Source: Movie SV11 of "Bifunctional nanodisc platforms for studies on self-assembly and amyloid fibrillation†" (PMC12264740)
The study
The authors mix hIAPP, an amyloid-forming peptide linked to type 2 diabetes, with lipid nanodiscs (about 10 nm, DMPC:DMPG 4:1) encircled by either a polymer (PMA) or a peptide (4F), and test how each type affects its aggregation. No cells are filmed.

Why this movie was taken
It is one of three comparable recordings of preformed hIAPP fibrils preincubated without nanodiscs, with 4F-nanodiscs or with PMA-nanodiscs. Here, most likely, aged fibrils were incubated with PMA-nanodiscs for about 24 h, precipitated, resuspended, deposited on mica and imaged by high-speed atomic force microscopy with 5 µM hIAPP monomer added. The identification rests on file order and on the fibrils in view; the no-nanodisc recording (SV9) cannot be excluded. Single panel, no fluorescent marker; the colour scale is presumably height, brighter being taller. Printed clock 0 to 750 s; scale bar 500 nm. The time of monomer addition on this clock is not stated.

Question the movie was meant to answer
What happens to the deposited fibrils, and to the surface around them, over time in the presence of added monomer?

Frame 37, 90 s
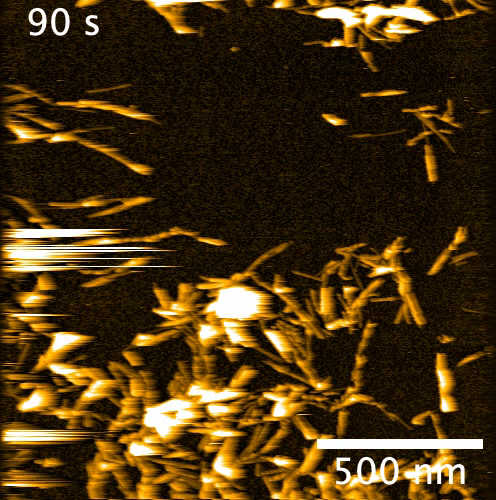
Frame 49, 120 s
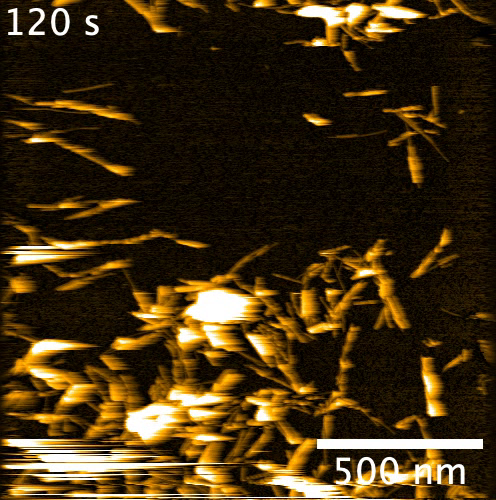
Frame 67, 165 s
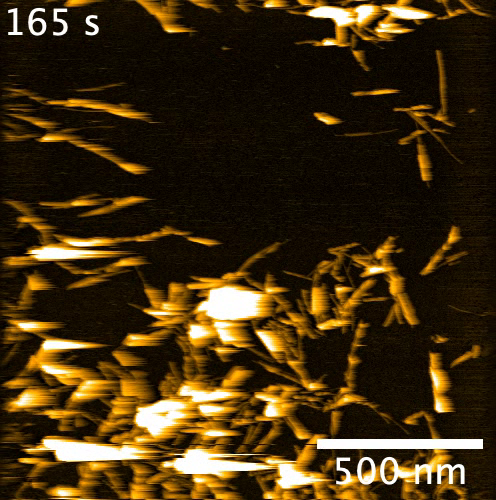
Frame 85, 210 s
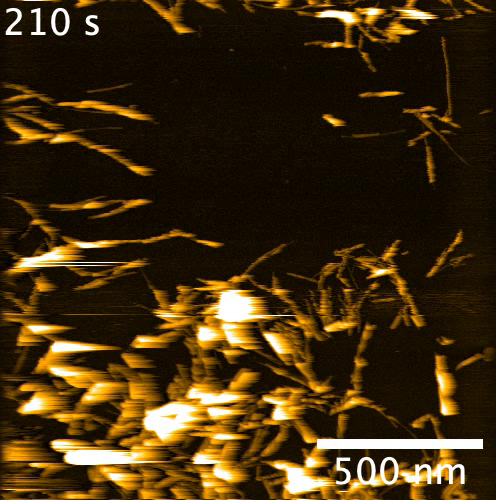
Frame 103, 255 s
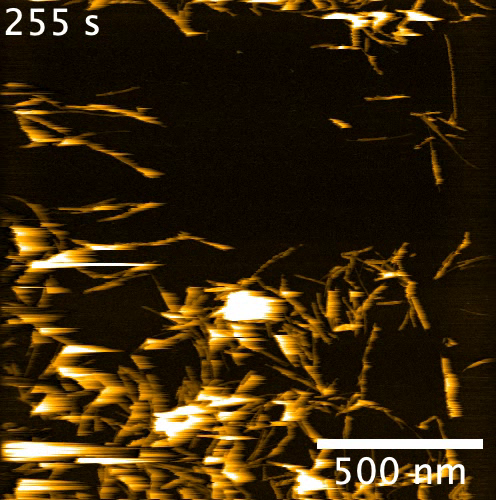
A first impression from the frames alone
One fibril end bursts, pauses, resumes, then stays arrested for about 500 s while neighbouring ends start growing. Seen: the rod goes from about 70 nm at 90 s to about 215 nm at 150–165 s, nearly stops, reaches about 280 nm by 240 s, then shows no confirmed net growth to 750 s. During that arrest the solitary rod beside it (from about 555 s) and a side branch (from about 720 s) lengthen, as do a flank stub and a small strand. Known: stop-and-go growth occurs in other amyloids. Inference: the final arrest is local to this end, through a misfolded cap, a change of growth face or contact with the tall aggregate. The short pause and the final arrest may have different causes, because only the short one reversed here.

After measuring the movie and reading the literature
Amylin fibril tip grows, stalls, then restarts
One amylin fibril tip sprints after peptide is added, stalls for at least about four and a half minutes just short of a clump, and is later found joined to that clump; such stop-and-go growth is already known for amylin.

First, what could not be tested: no other fibril movie is available, and monomer level, scan force and raw height are unknown. Causes below are therefore inference. The claim of a 500 s arrest came out against the reader.

Amyloid fibrils lengthen when peptide joins their ends. The reader saw one amylin fibril sprint, pause, sprint again and stay arrested while neighbours grew, and inferred a local block.

The sprint is real. From 51 distinct scans, the upright rod measures about 40 nm until 90 s, 189 nm at 150 s and 247 nm at 225 s. The short pause is one scan interval, too little to build on.

The tip is then still from 225 to at least 495 s, with about 30 nm of bare mica before the aggregate. A ridge crosses that gap in 0 of 10 scans at 240-375 s, 3 of 7 at 600-690 s and 4 of 4 at 705-750 s. So this one rod stalled for at least about 270 s, then advanced about 20-30 nm to the aggregate. Smear blinds the test at 390-585 s for most scans, and a simpler tip finder shows only about 9 nm of change, so the restart is likely rather than certain. Contact did not begin the stall; it may explain the last stop.

Of six ends measured, three surge at about 105-165 s: the upright, the diagonal and the left end of a curved strand. The diagonal tip on bare mica then shows no further growth (outer segment 0 of 4 scans at the end). The curved end cannot be followed after about 390 s. Two of six stall and restart: the upright and a side branch, whose outer segment is empty in 27 scans and filled in 3 of 4 at 705-750 s. One of six, the same branch, steps forward at about 255-300 s while the upright is still. The solitary rod starts only at about 555 s. This favours stalls set at single ends, but the shared surge and the low accumulation in mid-movie leave falling local monomer open.

The source paper's Fig. 2f is this field at 720 s, with an elongation arrow on this rod. The movie is thus SV9, without nanodiscs. The paper reports elongation but, in what I read, no pauses.

The nearest paper, PMC7352471, already reports stepwise amylin growth with pauses, and says a growing end stops on meeting another fibril. RolA and prion fibrils behave similarly. What remains is one long stall with a probable restart: ordinary, and too few events to establish a separate state.

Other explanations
1. Falling local monomer after the addition: about 20% as main cause of the stall. For: 3 of 6 ends surge together then slow. Against: the side branch advances at 255-300 s (0/14 then 8/8 scans), and newly occupied area rises late (upper right, 12-level threshold, per minute from 30 s: 3,120,87,20,74,36,46,237,217,558,586 px, last bin 164). That count is low at 210-450 s, which fits this rival, and late smear inflates it.
2. Contact with the aggregate causes the stall at 225 s: under 10%; gap empty in 10 of 10 scans.
3. A second rod sliding along the first: under 3%; the base stays occupied while the tip advances.
4. Drift or broadening producing the main growth: under 1% (about 210 nm against about 3 px error). For the late 20-30 nm, aggregate smear, bending or local distortion: about 15%.
5. Scanning force or mica stalling the end: not testable.

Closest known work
NEAREST: PMC7352471 (opened), a review sharing three authors with the source: HS-AFM kymographs of full-length amylin show stepwise, polarized growth with pause times (its ref. 108, not opened). It also states that a growing end that encounters another fibril stops and elongates no further (its Fig. 1b, Abeta42). Same: peptide, method, pauses, contact stop. Left as new: only one upright-rod stall of at least about 270 s in aged seeds at pH 5.5, not in kind.
PMC12912973 (opened): RolA rodlets alternate growth and pause, mean dwell about 60-75 s; called likely universal for amyloid.
PMC10100569 (opened): prion protein stop-and-go over multiple time scales, attributed to misbound species on ends.
PMC10323017 (not opened, search abstract only): alpha-synuclein two-phase elongation, stop-and-go excluded as its cause.

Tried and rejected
The first column-wise tip finder jumped to 320 nm after 390 s because aggregate and nodule pixels entered the window; replaced by path kymograph, median profiles and the per-scan gap test with displaced control and positive control. Single-threshold lengths flickered on thin strands (side branch 705 s read 70 nm, 660 s 107 nm at the lower threshold), so segment presence counts replaced them. Earlier statements that the side branch was already 105-110 nm at 660-690 s, and that the upright stall lasted 300-370 s, are withdrawn as too exact. A synchronous stop of all ends was rejected because of 1 of 6 ends (side branch).

